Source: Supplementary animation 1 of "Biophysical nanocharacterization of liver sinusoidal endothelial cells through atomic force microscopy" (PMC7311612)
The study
A review with some new data on atomic force microscopy (AFM) of liver sinusoidal endothelial cells (LSECs) in culture. These cells have fenestrae, open pores through the cell of about 50-300 nm with no diaphragm, grouped in sieve plates. Openings above 400 nm are called gaps.

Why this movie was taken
To follow live, isolated primary LSECs on glass in the first hours after isolation. No drug is mentioned for it. There is no fluorescent marker: a tip probes the surface point by point and each frame is a map built from force-distance curves. The colour scale is not given; it is probably height (dark low, bright high), though a stiffness map is not excluded. Species is not stated for this movie, probably mouse. The printed clock reads 0 min in the first frame (scale bar 5 µm) and 123 min in the last (scale bar 500 nm), so the field or magnification changes during the file. Frame interval is not stated; horizontal streaks may be scanning artefacts.

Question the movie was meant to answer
What happens to fenestrae and sieve plates over time in living cells soon after isolation, and can individual fenestrae be followed?

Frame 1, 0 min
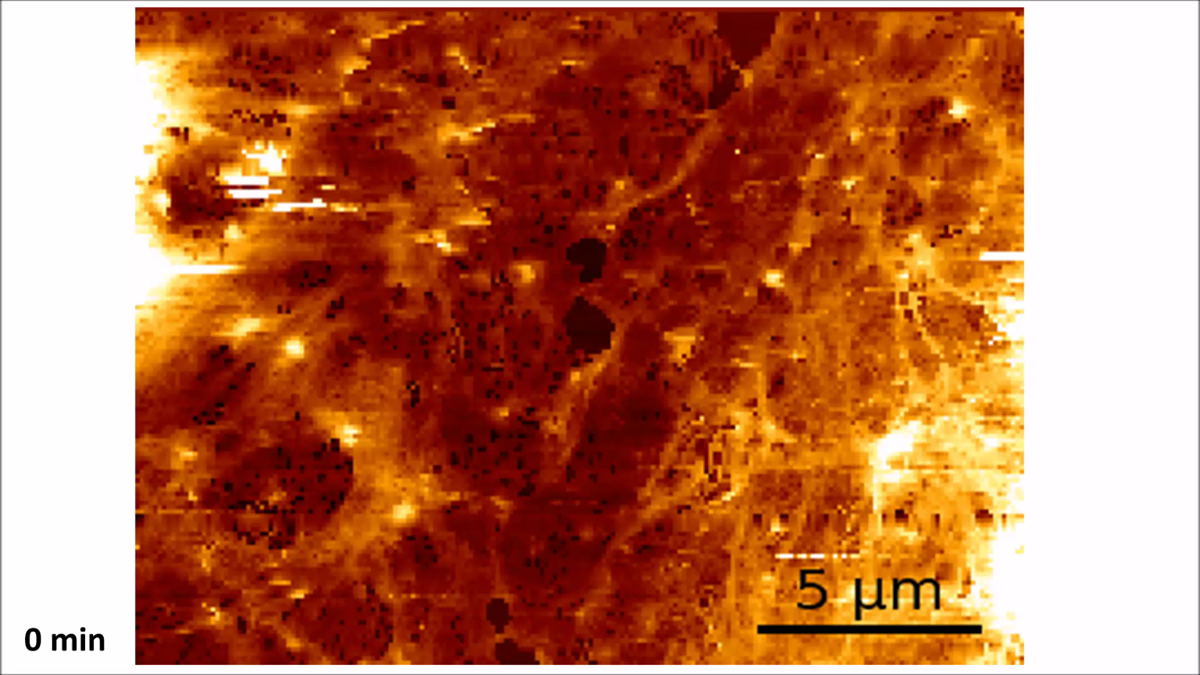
Liver sinusoidal endothelial cells spread here into a very thin, perforated sheet, the form that in the liver lets plasma, solutes and small lipoproteins reach hepatocytes while holding back blood cells. Fenestrae pass right through the cytoplasm without a diaphragm. From other work, an actin-spectrin cytoskeleton and membrane organisation support them, with actomyosin tension helping set their diameter, and LSECs gradually lose them in culture. The movie asks whether single pores in live cells open, close, move or persist soon after isolation.

At the start the cells are well spread and still fenestrated. If the map is height, the raised areas at both sides are probably thicker, perinuclear cytoplasm, and the low zone between them is flattened periphery. This thin cytoplasm carries many small pits, clustered into sieve plates, including an oval one bounded by thicker cytoplasm at lower left. Raised cords between the plates are probably cytoskeletal bundles or overlapping cell margins.

Several openings of roughly 1 µm, two of them close together near the centre, count as gaps. They may be fused fenestrae or spaces where neighbouring cells fail to meet; their position near a raised cord leaves both possible. Most pits span only a pixel or two, so pore diameters cannot be judged yet.

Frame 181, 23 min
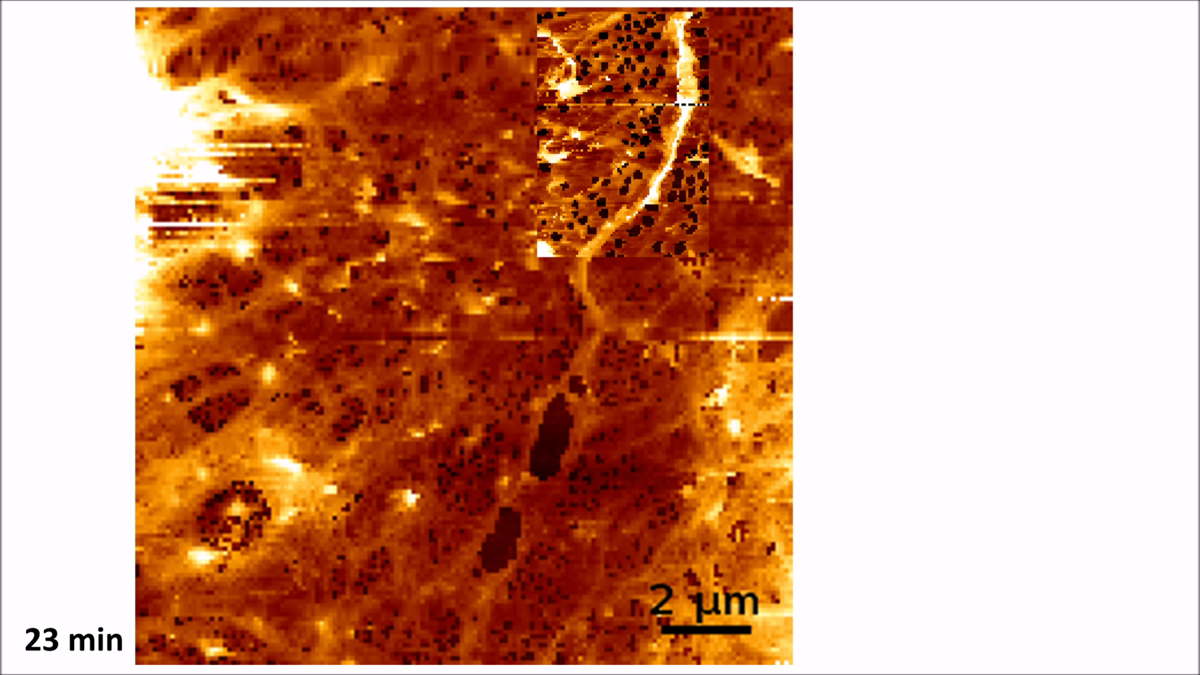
The sheet is being remodelled within minutes. By 9 min the rounded gaps near the centre have given way to an elongated opening, and by 15 min two slit-like gaps, separated by cytoplasm, lie farther along the same line. The gaps may have travelled, merged and been split by a new bridge, or closed while others opened; maps minutes apart cannot tell. They line up with the raised cord, which itself shifts, so I now favour a junction or overlap between two cells pulled by actomyosin, over fused fenestrae.

The oval sieve plate narrows from about 3 to 1.7 µm by 15 min, at least as fast after 9 min as before, and its centre rises. Thicker cytoplasm is probably closing in around it, by contraction or flow.

After 15 min only the finely scanned patch is new. It resolves open fenestrae, mostly 140-160 nm across, on both sides of the cord, and their pattern changes between 21 and 23 min while their number stays near 75-80. A smooth, pore-free domain about 1 µm across disappears from beside the plate, the upper cord broadens from about 0.2 to 0.4 µm, and thick cytoplasm with a branching ridge occupies a new place. Fenestration persists, but its layout does not; individual pores cannot yet be matched.

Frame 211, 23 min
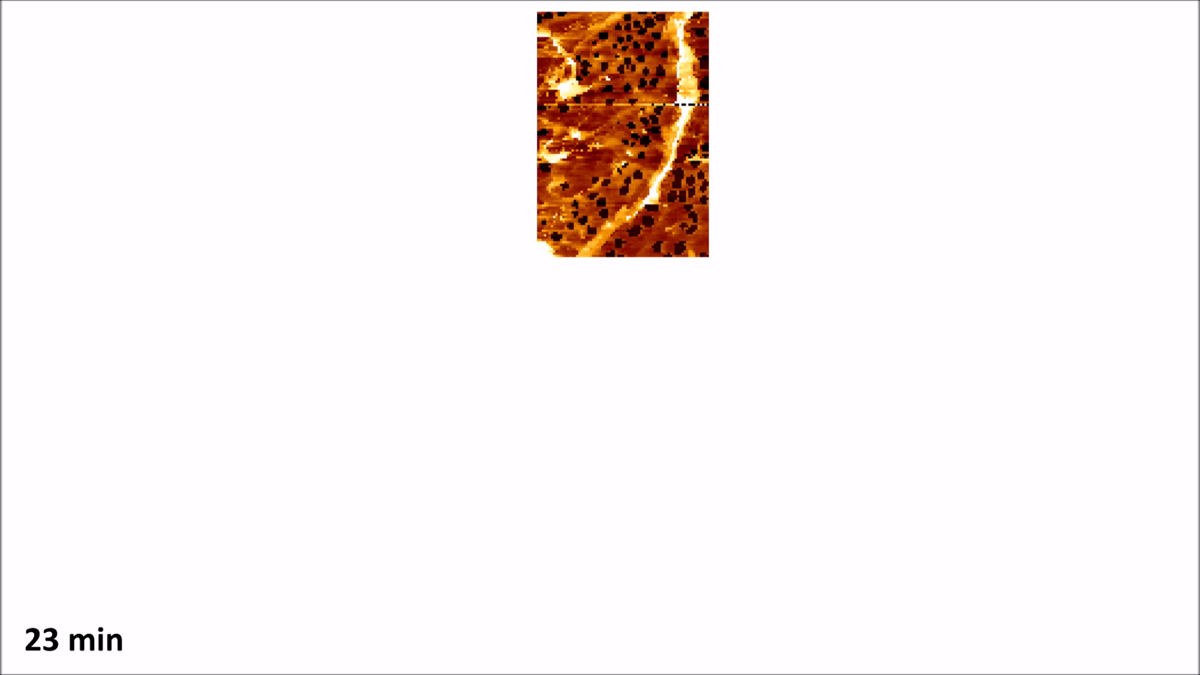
The cells have not visibly changed: the clock still reads 23 min and the fine patch shows the same pores and cord as before. Only the surrounding overview has been dropped, so the disappearance of the two slit-like gaps and the oval sieve plate is a change of view, not closure. Their fate can't be followed from here.

What remains, roughly 3.4 by 4.8 µm of cytoplasm, is sampled finely enough to show how the sheet is organised. Fenestrae crowd the low, thin cytoplasm on both sides of the cord, separated by narrow bridges, while the cord itself and the raised, streaked cytoplasm farther from it carry few or none. That fits the idea that pores form only where the cell is thin enough for its upper and lower membranes to meet, with thicker cytoskeletal regions excluding them. The cord, with its neighbouring pores, should be a useful landmark for matching single fenestrae in later maps.

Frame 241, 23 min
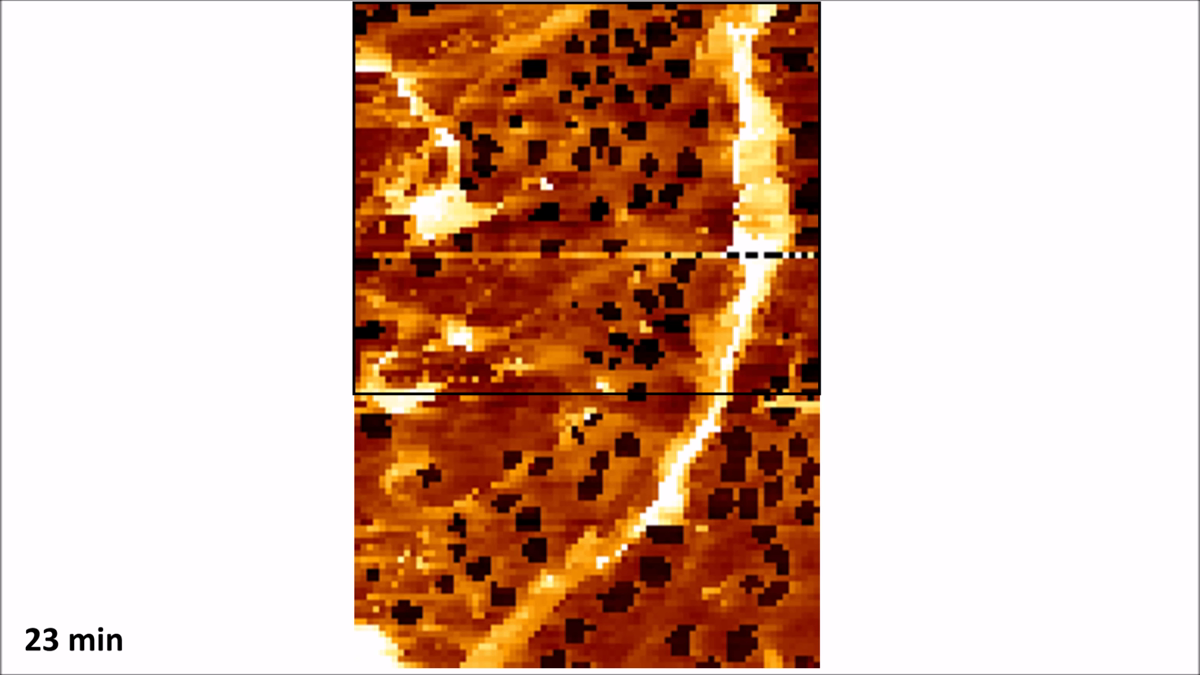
The cells are unchanged: this is the same 23 min map enlarged, so no pore opened, closed or moved. What it adds is sieve plate structure. At roughly 50 nm per map point, most fenestrae are two to five points wide, about 100-250 nm, which is the expected range but too coarse to detect small diameter changes. Some openings beside the cord are elongated and larger, probably adjacent pores fusing or separated by bridges too thin for the tip to resolve.

One correction: thinness alone doesn't explain where pores form. Several of the lowest, smoothest stretches between plates carry few pores, while the bridges within plates are often slightly higher. Thin cytoplasm is probably necessary but not sufficient; a local actin-spectrin mesh or membrane domain could define each plate, though uneven levelling of the map may contribute.

The outlined upper area holds two pore clusters beside the cord, whose distinctive arrangement should help match individual pores later.

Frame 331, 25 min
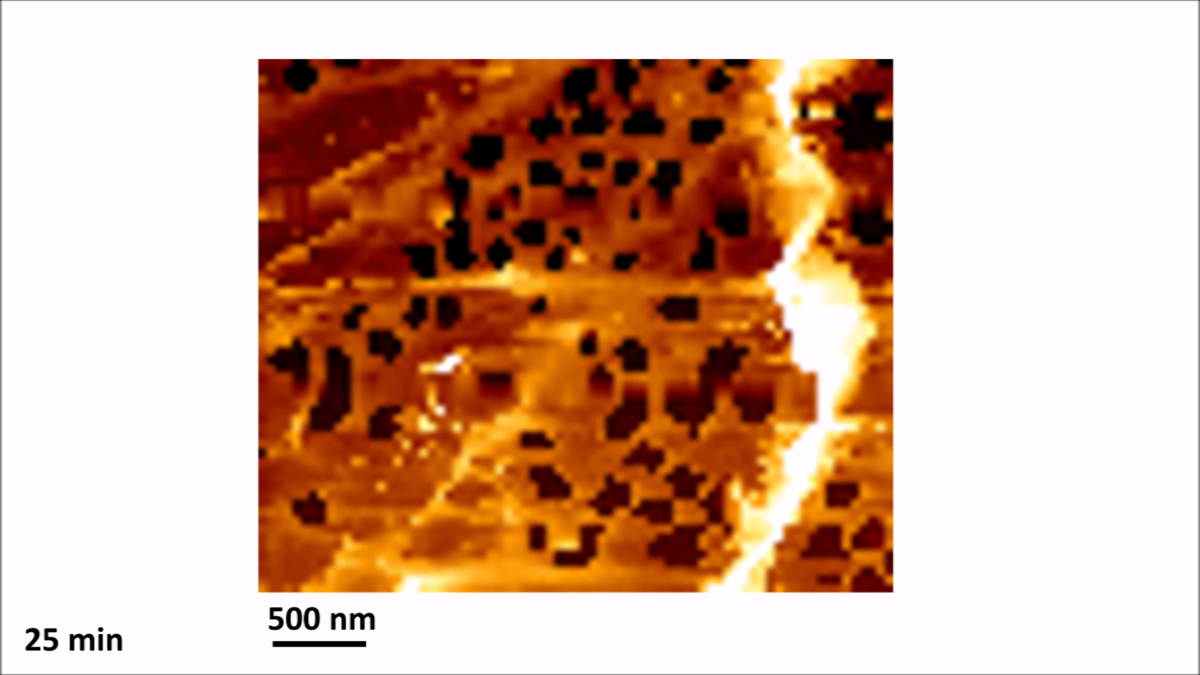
The sieve plates stay open, but the cytoplasm around them is reorganised within two minutes. To the left of the upper plate, the thick patch and its branching ridge have gone, leaving thin cytoplasm with oblique strands. Fenestrae, including one about 400 nm long, now occupy a low area lower on that side where few were seen. The thick cytoplasm may have retracted or spread out, allowing new pores, or it may have uncovered or carried in existing ones.

The cord persists but its upper part is kinked, and its swelling is shorter and more pronounced. This fits a soft, overlapping cell margin reshaped by actomyosin better than a rigid bundle.

The upper plate now sits higher in the area, while the lower one looks broader and more populated. Sheet movement, stage drift and pore turnover could all contribute, and disturbed scan bands distort some rims. The pore arrangement I expected to serve as a landmark does not permit confident one-to-one matching even here, so neither pore opening nor closure is established.

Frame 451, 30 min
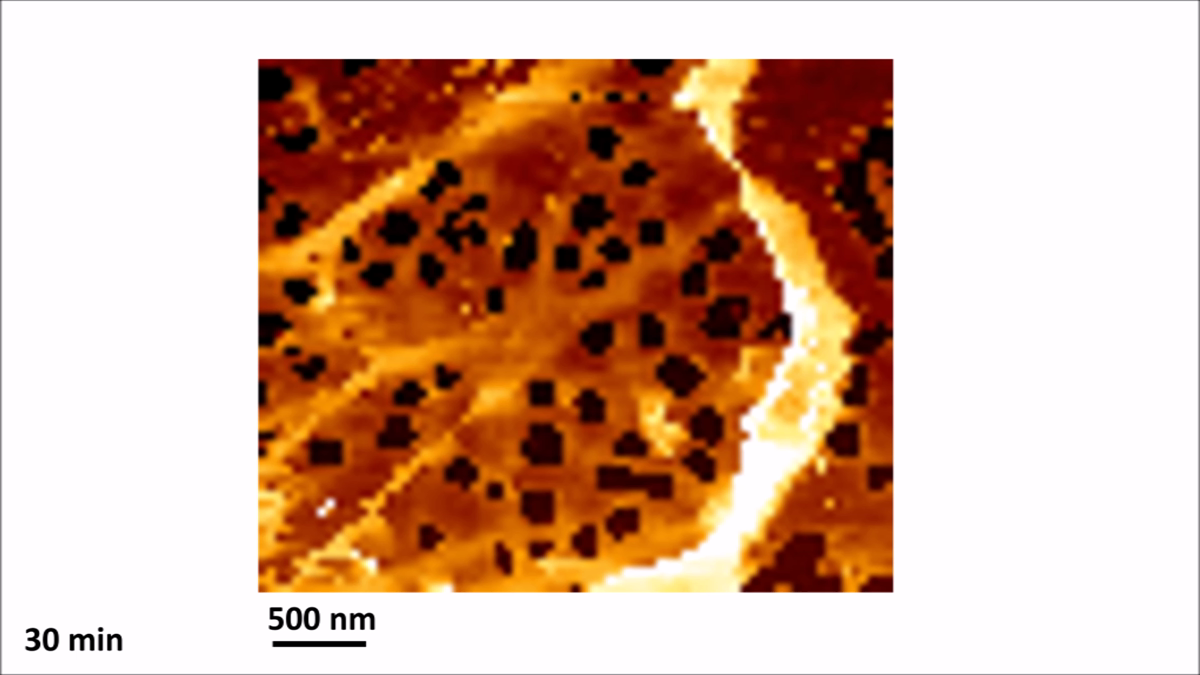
The fenestrated sheet stays perforated but its sieve plates are rearranged, so plates are not fixed compartments on a scale of minutes. The dense upper plate first loosens, leaving a broad stretch nearly free of pores at 27-28 min. By 29-30 min fenestrae occupy much of that stretch, and most are separate openings of about 150-250 nm. New pores may have formed there, but neighbouring groups could also have been carried in by cytoplasmic flow or drift, so opening isn't proven.

Oblique strands sharpen by 30 min, with fenestrae lying in the lanes between them. These are probably actin bundles that exclude pores and partly set plate boundaries. The straight horizontal ridge dividing the plates at 25 min is gone and was probably a scan disturbance.

The cord changes from kinked and swollen to a smoother bow, its upper end shifting away from a low, smooth area that widens on its far side. This still fits a soft cell margin being pulled by its neighbours.

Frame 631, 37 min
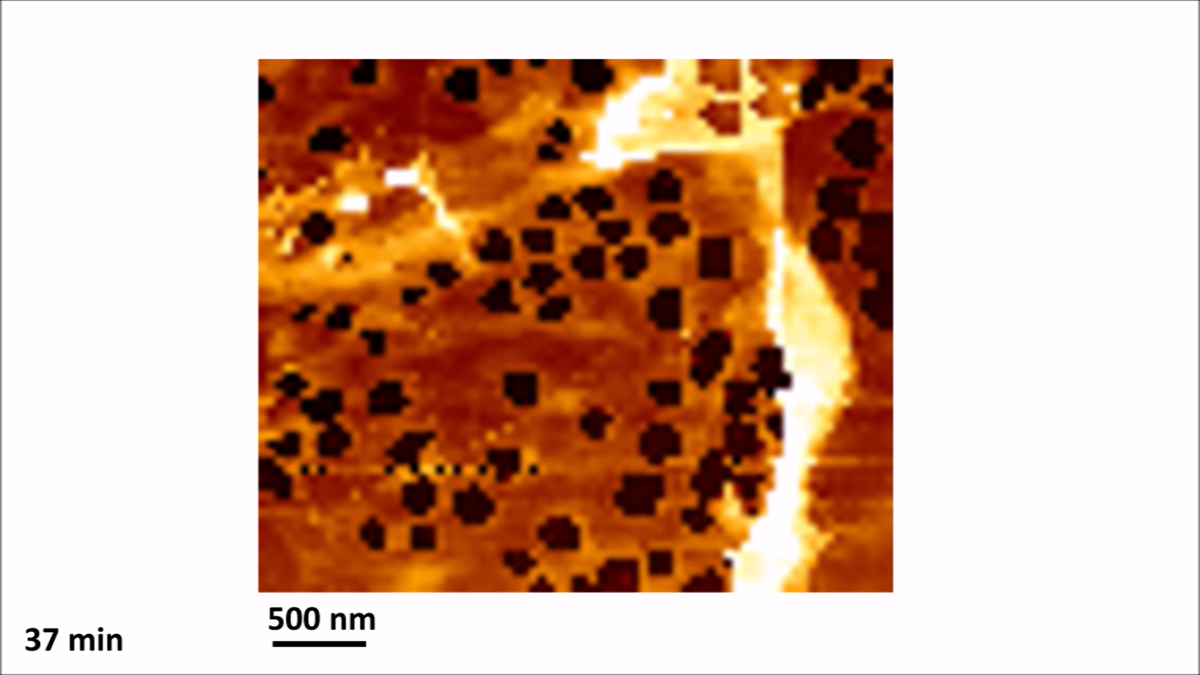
The fenestrated sheet settles into a more recognisable pattern while its margin keeps changing shape. After sparser coverage at 31 min, about a dozen fenestrae gather in a wedge between the upper oblique strand and the cord, and from 32 min this plate can be followed as a group to 37 min. That tempers my earlier view: plates can persist for at least five minutes while their pores are rearranged. Individual pores, mostly 145-200 nm, still cannot be matched securely.

The lower strands fade, yet a smooth, pore-poor stretch still separates the upper and lower plates, so visible bundles cannot be the only boundary. A finer actin-spectrin mesh probably contributes.

The cord broadens into a flattened flap around 35-36 min, then narrows and straightens, as a soft cell margin under changing tension might. Fenestrae crowd its far side too, most distinctly at 36 min. Thick cytoplasm also gathers at the cord's upper end from about 33 min and spreads into a broad patch over the sheet by 37 min. Its openings have intermediate floors, as expected if a cell margin overlaps a neighbour there, although the patch's straight lower edge may be sharpened by the scan.

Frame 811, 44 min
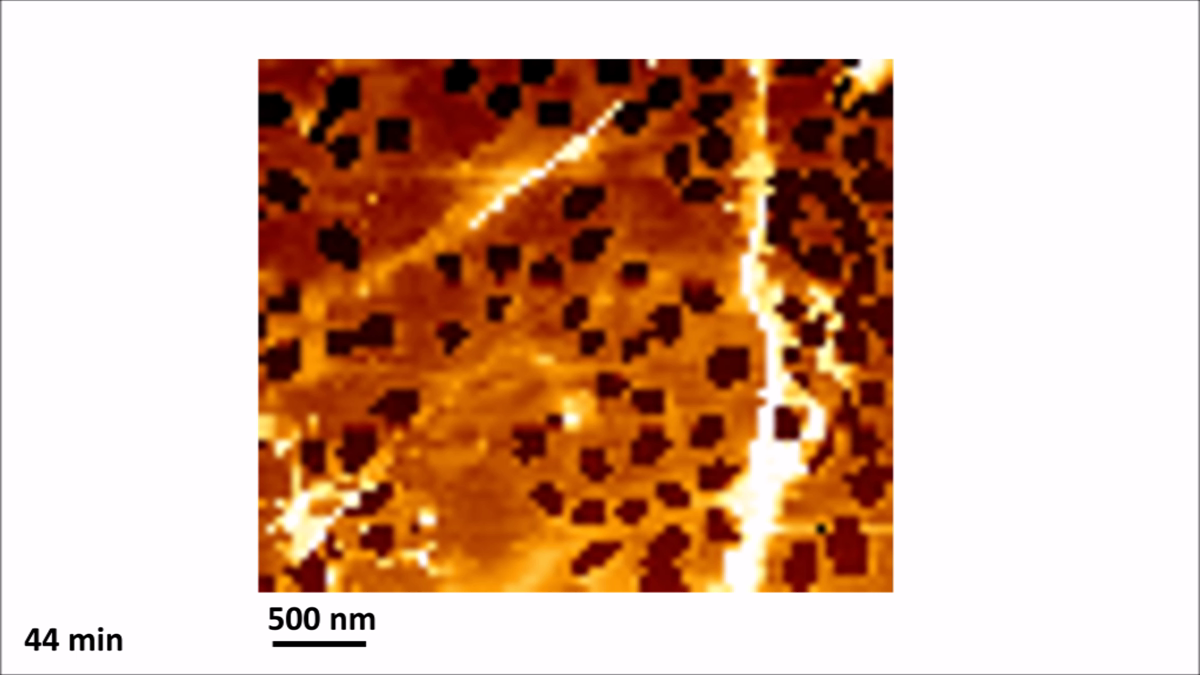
The cell margin is thinning and becoming perforated. The broad flap beside the cord is still solid at 39 min, but from 40 min its far side breaks into a ragged lace with openings, and by 44 min a narrow upper cord and a porous fringe remain. Margin cytoplasm probably retracts or spreads thin enough for pores to form, though pores already beneath an overlapping flap could have been uncovered.

The thick patch at the cord's upper end changes similarly. It persists at 38 min, then narrows into a ridge arching into the cord. From 39 min fenestrae occupy that corner, and by 44 min the ridge is thin and detached from the cord. With both areas opening up, visible pores rise from just under 60 at 37-38 min to about 70 at 40-44 min.

The upper plate remains recognisable to about 42 min, then becomes sparser, while the lower plate beside the cord persists. A thick ridge at lower left appears at 41 min, reorients and fragments, perhaps a loose membrane fold. Individual pores still can't be matched securely.

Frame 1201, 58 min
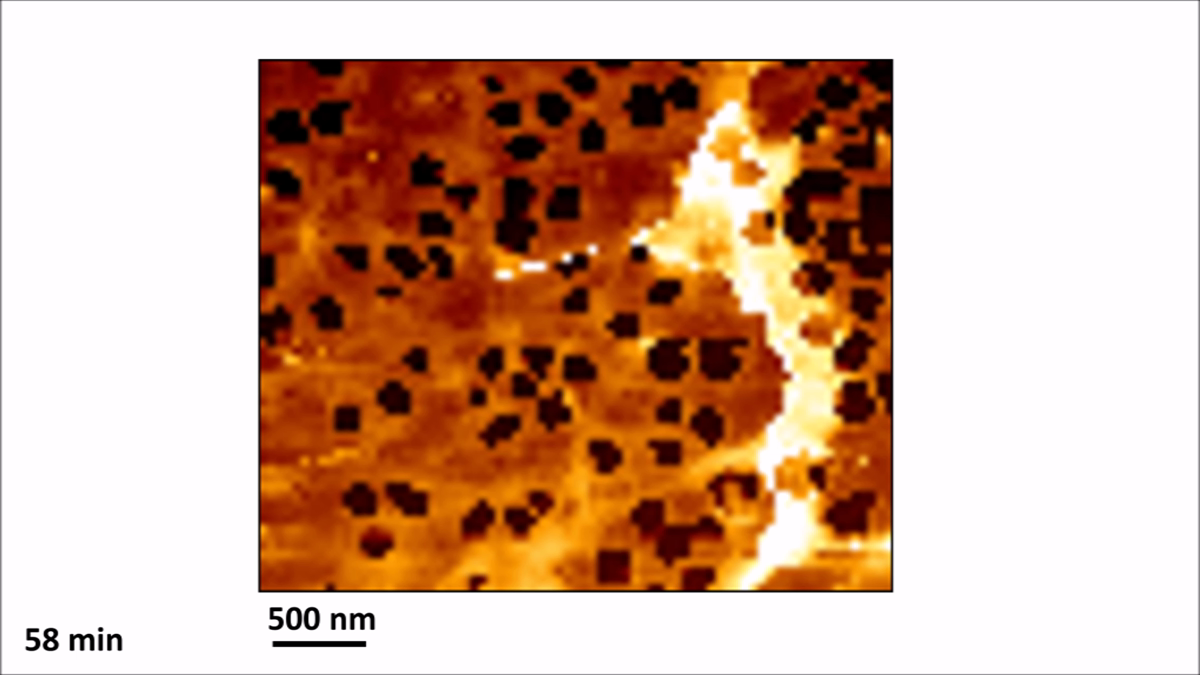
The cell margin spreads back over its neighbour, so the thinning I described at 44 min was one phase of a reversible cycle. The narrow cord widens into an angular flap by 46 min, sends a thick knob over the sheet at 47 min and reaches roughly 0.7-0.9 µm across at 48 min. It is about 0.6 µm wide by 50 min, then narrows and bows by 55 min, as a ruffling or tension-loaded edge would.

The flap's openings at 48 and 58 min give good evidence for overlap: several have intermediate floors, while pores in the surrounding sheet are dark. If this is height, the tip is probably landing on a second cell beneath, though shallow or incompletely open pits are possible.

A thin strand swings from oblique to nearly horizontal, ending near a spike on the margin from 48 min. By 56 min that point is drawn into a broad corner, suggesting a tether, perhaps a filopodium or retraction fibre.

Fenestrae, mostly 145-200 nm, now occupy much of the formerly pore-poor stretch, so that boundary was temporary. Many pores also hold their place over a minute: between 51 and 52 min 28 of about 66 recur within 80 nm, where chance alignment would give about nine.

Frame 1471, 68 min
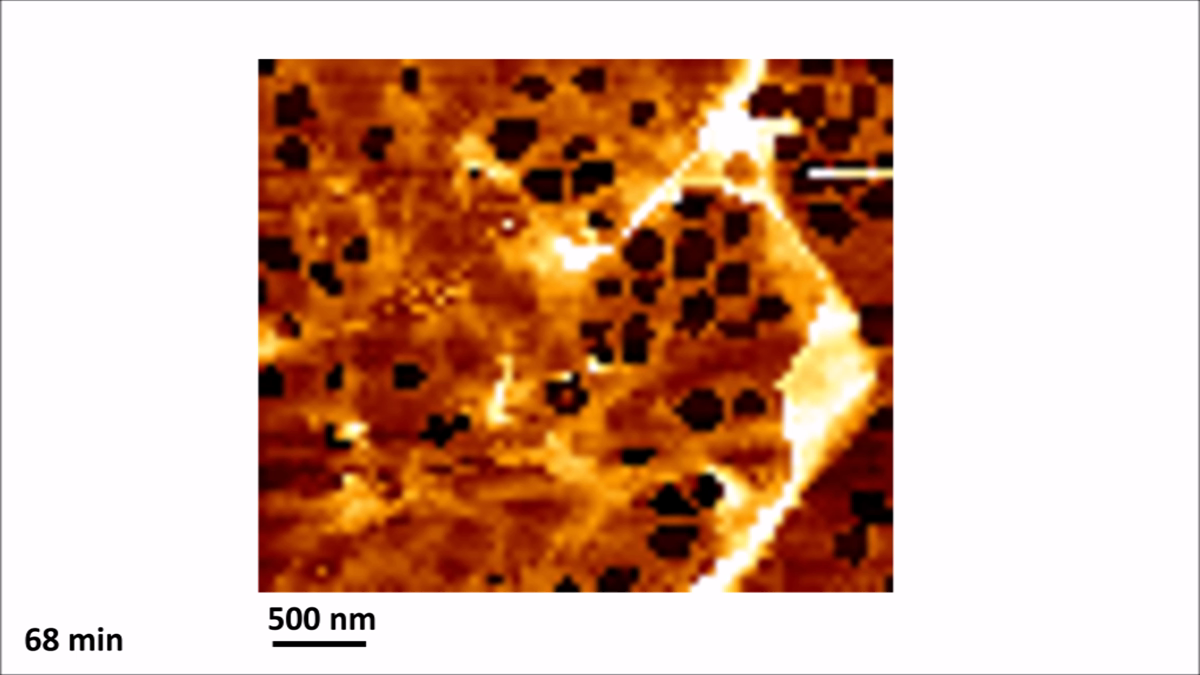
The sheet now sorts its pores into one dense plate bounded by tensed edges, while the cytoplasm to its left loses them. The strand joins the margin flap, and by 63-65 min the two form a smooth arc over a plate of open fenestrae. The cord bows outward by 0.2-0.3 µm as the upper flap narrows, then sharpens into a corner by 68 min. This supports the tether I suspected, with actomyosin pulling a curved edge taut, and the plate probably being reshaped with it.

At lower left, fenestrae fall stepwise, from 12-15 around 59-60 min to 7-9 at 61-66 min and about three at 67-68 min, as rough, raised patches appear. Local thickening or ruffling could close or cover them, though loose material or repeated probing could contribute.

Pores are unusually traceable here. From 60 to 65 min 26-30 of roughly 65 recur in each next map after allowing a shift below 100 nm, against about nine by chance. One crescent-shaped pore beside the lower cord, part of its opening covered by a raised floor, is recognisable in most maps from 58 to 67 min, strong evidence that a single fenestra can persist for many minutes. Shallow-floored openings in the flap also recur, which favours overlap with a second cell.

